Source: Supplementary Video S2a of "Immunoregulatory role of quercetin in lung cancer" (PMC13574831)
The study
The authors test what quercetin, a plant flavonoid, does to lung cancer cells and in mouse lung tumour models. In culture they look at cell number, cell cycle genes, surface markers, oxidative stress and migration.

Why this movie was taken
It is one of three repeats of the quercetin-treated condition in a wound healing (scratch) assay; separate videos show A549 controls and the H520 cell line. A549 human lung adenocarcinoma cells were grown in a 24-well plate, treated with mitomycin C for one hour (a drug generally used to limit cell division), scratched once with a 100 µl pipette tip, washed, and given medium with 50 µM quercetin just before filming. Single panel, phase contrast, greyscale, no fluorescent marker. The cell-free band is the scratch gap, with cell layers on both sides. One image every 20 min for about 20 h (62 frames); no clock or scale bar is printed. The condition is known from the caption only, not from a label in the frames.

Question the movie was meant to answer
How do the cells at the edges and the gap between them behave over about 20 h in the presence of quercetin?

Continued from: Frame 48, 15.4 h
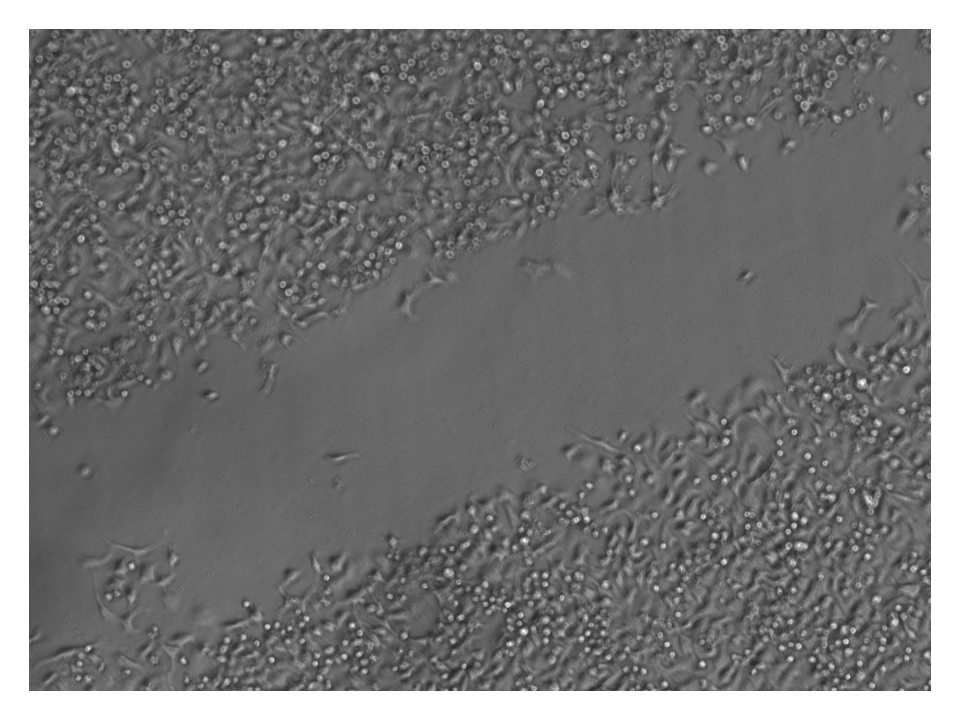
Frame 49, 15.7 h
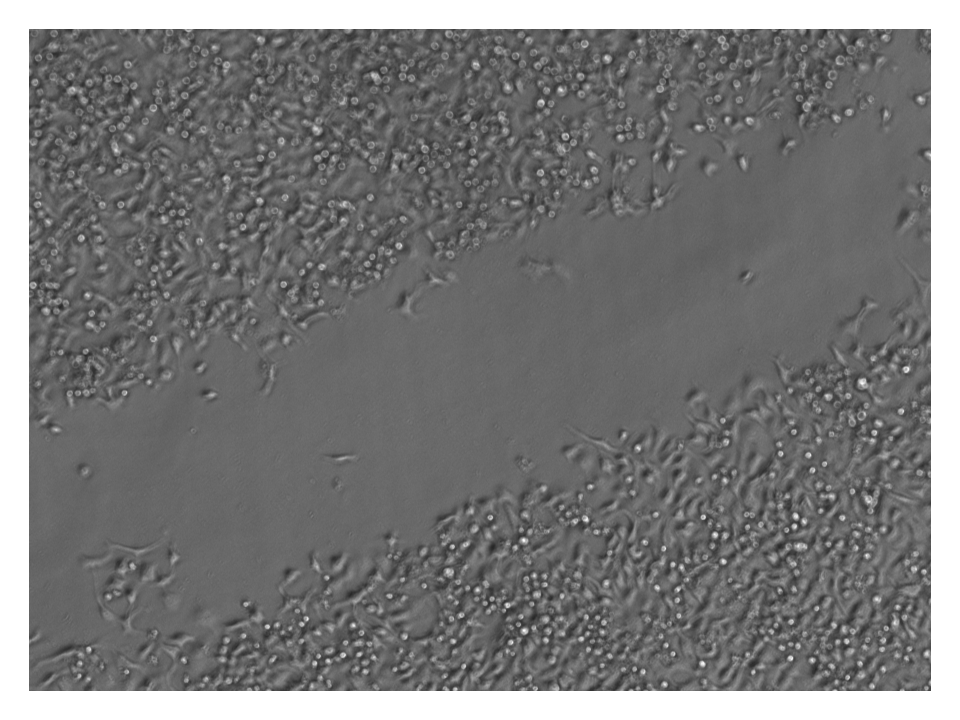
Closure stays stalled, and this interval is mostly a pause: neither sheet gains ground, and the stranded island keeps its branched outline. The lone spindle cell has stopped lengthening. It remains thin and tapered at both ends, with its centre in the same place beyond the granular body, which fits the tug-of-war proposed earlier: opposing protrusions probably balance, with neither end releasing. A longer pause between crawling steps would look the same over 20 minutes.

The clearest local change is at the upper margin beyond the large clump, where one rounded cell just off the edge becomes more oval, without moving appreciably inward. It may be starting to spread or merely reorienting. The other compact cells nearby remain compact, showing neither clear spreading nor fragmentation.

Most leading cells therefore keep their adhesions and elongated shape in quercetin, arguing against widespread detachment at the edges, but adhesion is not producing travel.

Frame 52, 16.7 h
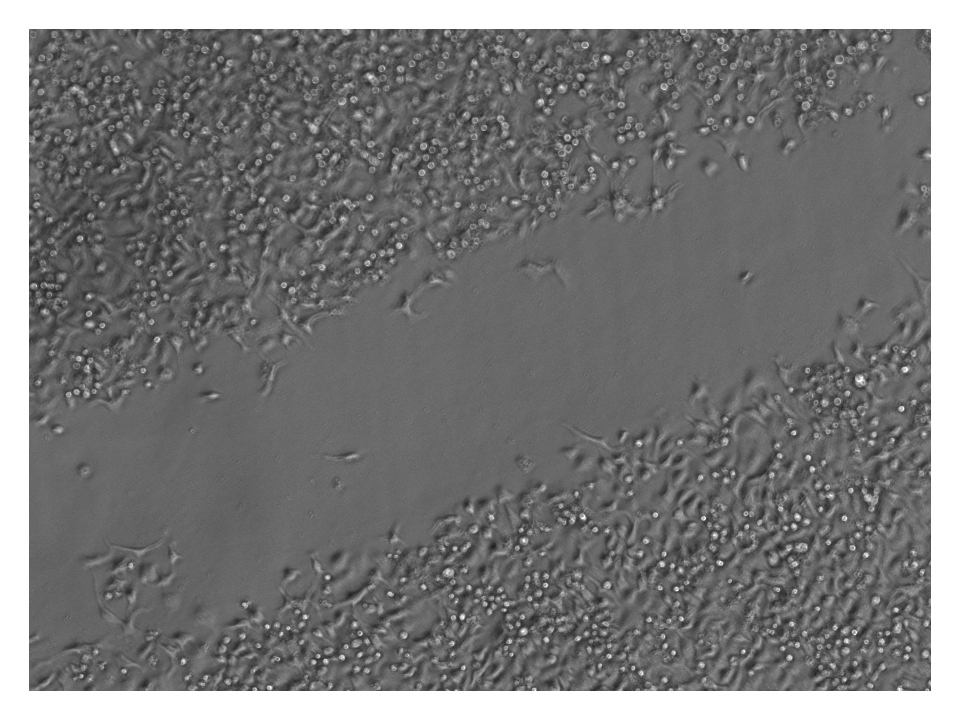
Closure stays nearly stalled, but leading cells are still changing how they hold the substrate and each other. Beside the large lower clump, the long cell bridge reaching into the gap, probably two cells joined by a process, changes shape by 16.4 h: the inner cell flattens from an elongated body into a low, granular fan, and the process joining it to the outer cell becomes short and faint. At 16.7 h the outer cell's tail still appears to reach the fan, so this is remodelling, not a clear break. Local adhesion spreading under the inner cell, with tension taken off the bridge, could produce it; the front does not move.

Protrusion continues elsewhere: one compact cell along the lower margin sends a tapered tip into the gap, and the branched cell ahead of the upper margin bends an arm further inward, but neither body follows. The oval cell off the upper margin lengthens slightly, favouring early polarisation over simple reorientation. The lone spindle cell lengthens by roughly a fifth while its centre shifts by only about a tenth of its length, so it still stretches without a dominant front. The island keeps its outline. Motility machinery remains active in quercetin, with little net migration.

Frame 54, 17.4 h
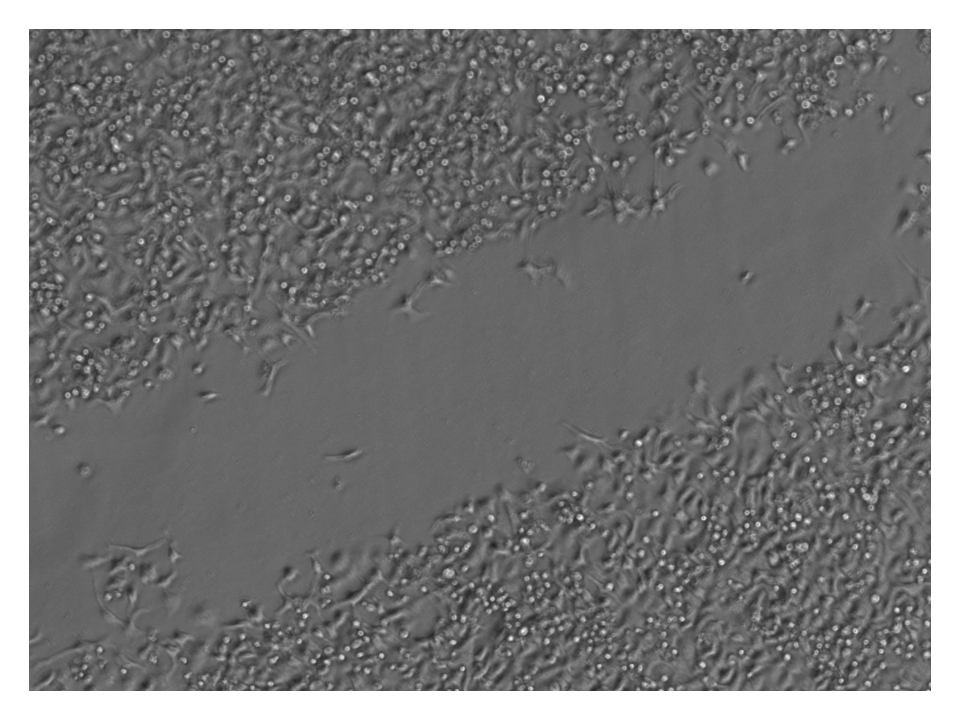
Closure stays stalled, with cells remodelling their contacts more than moving inward. Beside the large lower clump, the outer cell of the bridge tilts more across the gap while its tail still appears to touch the fan-shaped cell behind it. That fan-shaped cell keeps its low, granular body in place, and its contact with the margin cell below it is faint but becoming easier to see. The chain from margin to outer cell therefore still seems connected, probably through thin processes near the limit of what phase contrast can show.

The branched cell ahead of the upper margin keeps its fork and position, but its faint link to the sheet is harder to see, perhaps thinning under tension. The lone spindle cell keeps its stretched length without travelling, consistent with weak front-rear polarity. The oval cell and the island barely change.

Round cells look less conspicuous in the upper layer, but focus and shading change too, so this is not evidence of reattachment or loss.

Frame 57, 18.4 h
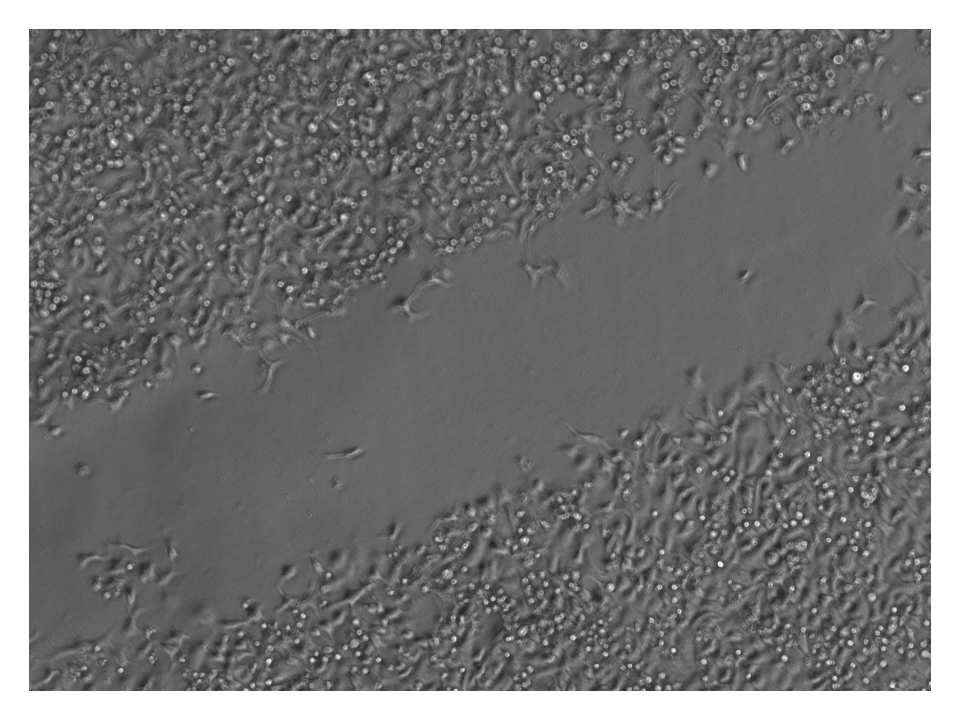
One member of the stranded island abruptly lets go, while wound closure stays stalled. A very thin, flattened cell had hung along the island's outer side, its curved arm running from an island cell down to a low body beside the branched cell near the lower margin. It is still stretched at 17.7 h; by 18.0 h both arm and body are gone and a compact, granular body sits at the island end. The cell probably lost its lower adhesion and recoiled under actomyosin tension, drawing its membrane and cytoplasm into one mass. Active retraction, or rounding at the start of cell death, would look similar at this frame interval. The shorter link from the island to the branched cell survives, and the other island cells barely shift, so this is local release, not general detachment. After the release, the branched cell shows a faint arm toward the lower margin.

Beyond the branched cell at the upper margin, two edge cells are now joined by a clearer, thinner arc, suggesting stretch without advance. The branched cell's own link to the sheet there is plainly visible again, which weakens my suggestion that it was thinning. The lone spindle cell has not moved. Quercetin-treated cells still generate tension, but it releases contacts rather than driving closure.

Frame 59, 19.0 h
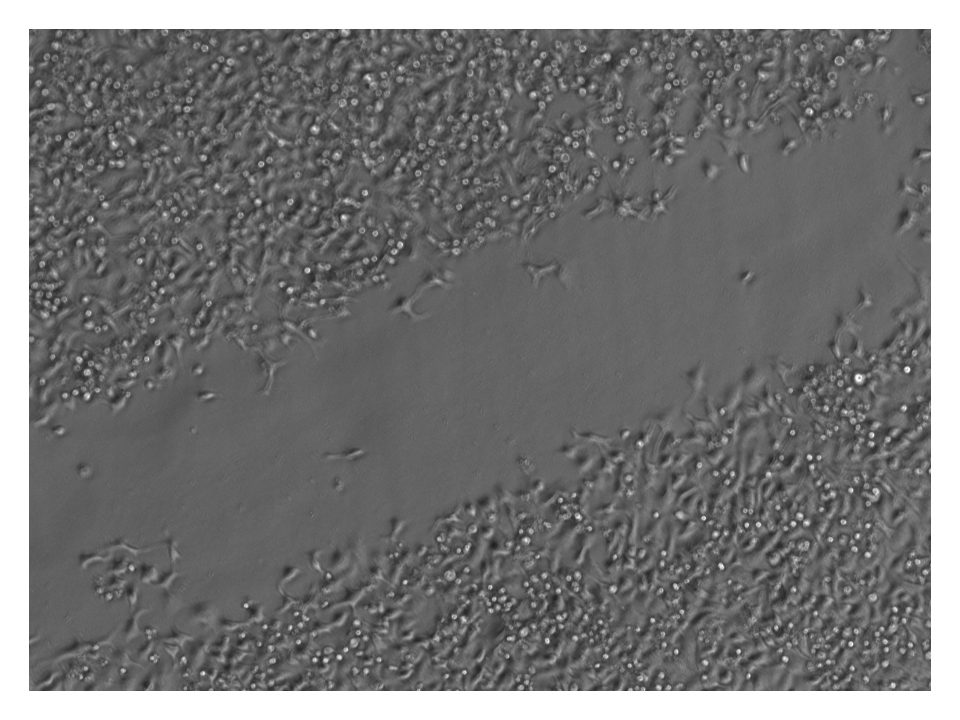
Closure remains stalled, and leading cells are still redirecting or withdrawing their protrusions without carrying the sheets inward. On the lower margin, the long leader that pointed into the gap at 18.4 h has a shorter tip by 18.7 h and then lies more along the edge. Its front adhesions have probably released or turned over, so actomyosin tension pulled the tip back toward the attached body. Beside the large lower clump, the outer cell of the bridge shortens and draws in its tail, and between 18.7 and 19.0 h it loses visible contact with the fan-shaped cell, so the chain parts there. The fan-shaped cell stays joined to the margin by curved arms, so the outer cell becomes isolated without moving the front.

The branched cell below the island strengthens its new arm toward the lower margin, which broadens where it meets the edge, while its link up to the island survives. It is probably building a second adhesion site after its outer neighbour let go. That neighbour's compact body stays granular and irregular, which could be blebbing or death. The lone spindle cell and the forked cell hold position, so adhesion persists in quercetin while net migration remains minimal.

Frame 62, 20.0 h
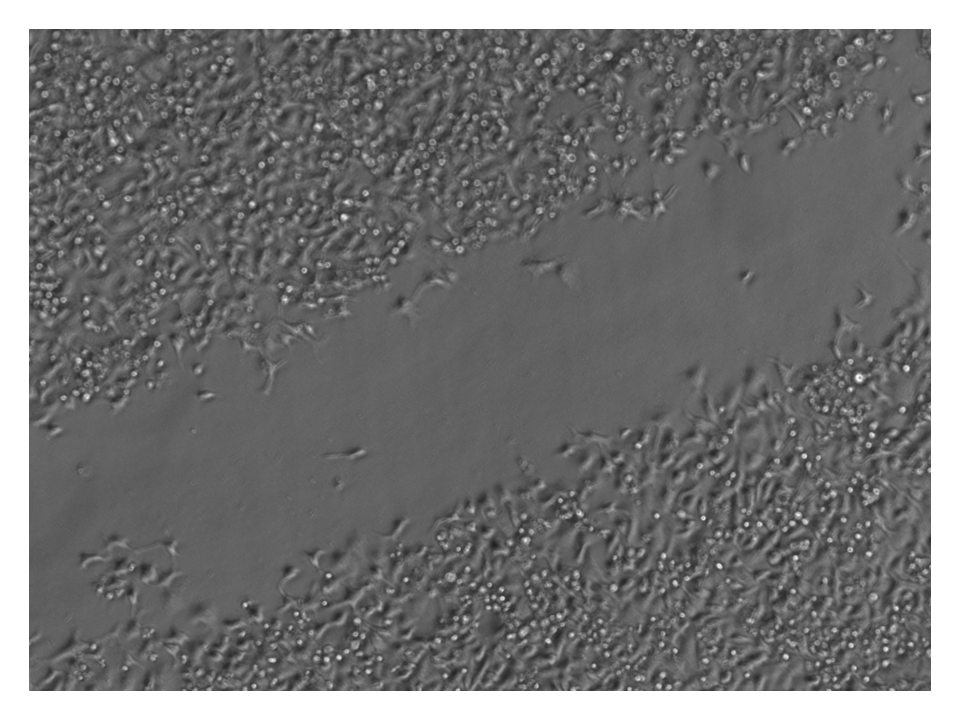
The wound is still open after 20 h, and in this last hour its leading cells keep reshaping their protrusions without pulling either sheet forward. Ahead of the upper margin, the flat cell draws in one prong and thickens between 19.0 and 19.7 h while its thin fan stays spread, probably through local adhesion release and myosin contraction. Further along, the outer cell of the arc-joined pair loses its sharp fork and looks flatter, but keeps its connection and advances little.

Beside the large lower clump, the outer cell stays short and isolated, while the fan-shaped cell left behind remains anchored to the margin by curved arms. On the island's gap-facing side, the long arc-shaped cell gathers its body toward one end and leaves only a thin thread to its neighbour, so it shifts along its own arm, not across the gap. The branched cell below the island keeps its arm to the lower margin. The compact cell near the island fades at 20.0 h, too late to distinguish flattening from death.

The lone spindle cell stays put. Under quercetin, adhesion and contractility persist, but net migration is poor; attributing that to quercetin needs the control.

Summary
Scratching leaves A549 cells with free edges, which normally triggers polarisation, protrusion, adhesion and rear retraction. Rac, integrins and actomyosin probably drive this here, but none is labelled. By 2.0 h the rounded rim cells and stranded island had begun flattening onto the plastic. From about 3 to 10 h both sheets crept forward, tapered leaders emerged, and single cells left from about 5.6 h as junctions probably yielded. The gap lost about a fifth to a quarter of its area by 9.8 h and about a third by 20.0 h. Closure did not stop suddenly: it ran at about 3–4% of the starting gap per hour until 4.6 h, then fell to about 1% per hour from about 7 h. The small gain after 12 h came mainly from the lower sheet. The lone spindle cell contracted by 13.4 h, re-extended along the gap by 14.8 h and kept lengthening until about 18 h almost in place. Other leaders extended and withdrew; a thin island cell collapsed into a compact body by 18.0 h, and a two-cell bridge parted by 19.0 h. At 20.0 h the wound remained wide open. Attachment and protrusion persisted, but rarely became sustained inward travel.

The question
This movie answers the descriptive question clearly and cannot answer the drug question alone. In 50 µM quercetin, the edges spread and advance early, then become ragged, with leaders, short files and a few detached cells reaching inward. Comparing 0.0 with 9.8 h shows most of the advance; 9.8, 13.4, 16.7 and 20.0 h show slowly creeping fronts with changing cell shapes. Mitomycin C makes migration and spreading the likelier sources of closure, but residual division is not excluded. Measured the same way, gap area fell by about 36% here and by about 40% and 20% in the other two quercetin repeats, against about 50%, 54% and 33% in the three control movies. That leans toward slower closure in quercetin, but the ranges overlap, starting widths and focus differ, and there are only three wells each. One control also slowed after about 7–10 h, so deceleration alone is not a quercetin signature. Neither cause nor mechanism can be read here.

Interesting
First, protrusion seems uncoupled from travel, most clearly after about 12 h: the spindle cell grows from about 13.8 to 18.4 h to well over its contracted length with little displacement, and margin leaders extend and withdraw. Poor front-rear polarity or slow adhesion turnover could explain this. I am confident in the pattern, not the cause. Track cells against controls while imaging paxillin and Rac or RhoA reporters.

Second, round, bright cells become more numerous in both layers, by about 15% between 0.0 and 9.8 h. They could be stressed, dying, loosely attached or mitotic. Bright spots rise at least as much in the two control movies that were in focus, so this is probably not specific to quercetin; mitomycin C or time in culture could produce it. Focus limits the count. Test with annexin V, a caspase reporter and phospho-histone H3, including mitomycin-only controls.

Third, a thin cell stretched along the island vanishes between 17.7 and 18.0 h, leaving a compact, granular body at the island end, and its branched neighbour then builds an arm to the lower margin. Tension-driven recoil is plausible, but active retraction or early death is equally possible; confidence is low from one event. Image a membrane marker every few seconds, with laser cutting or myosin inhibition and a death reporter.

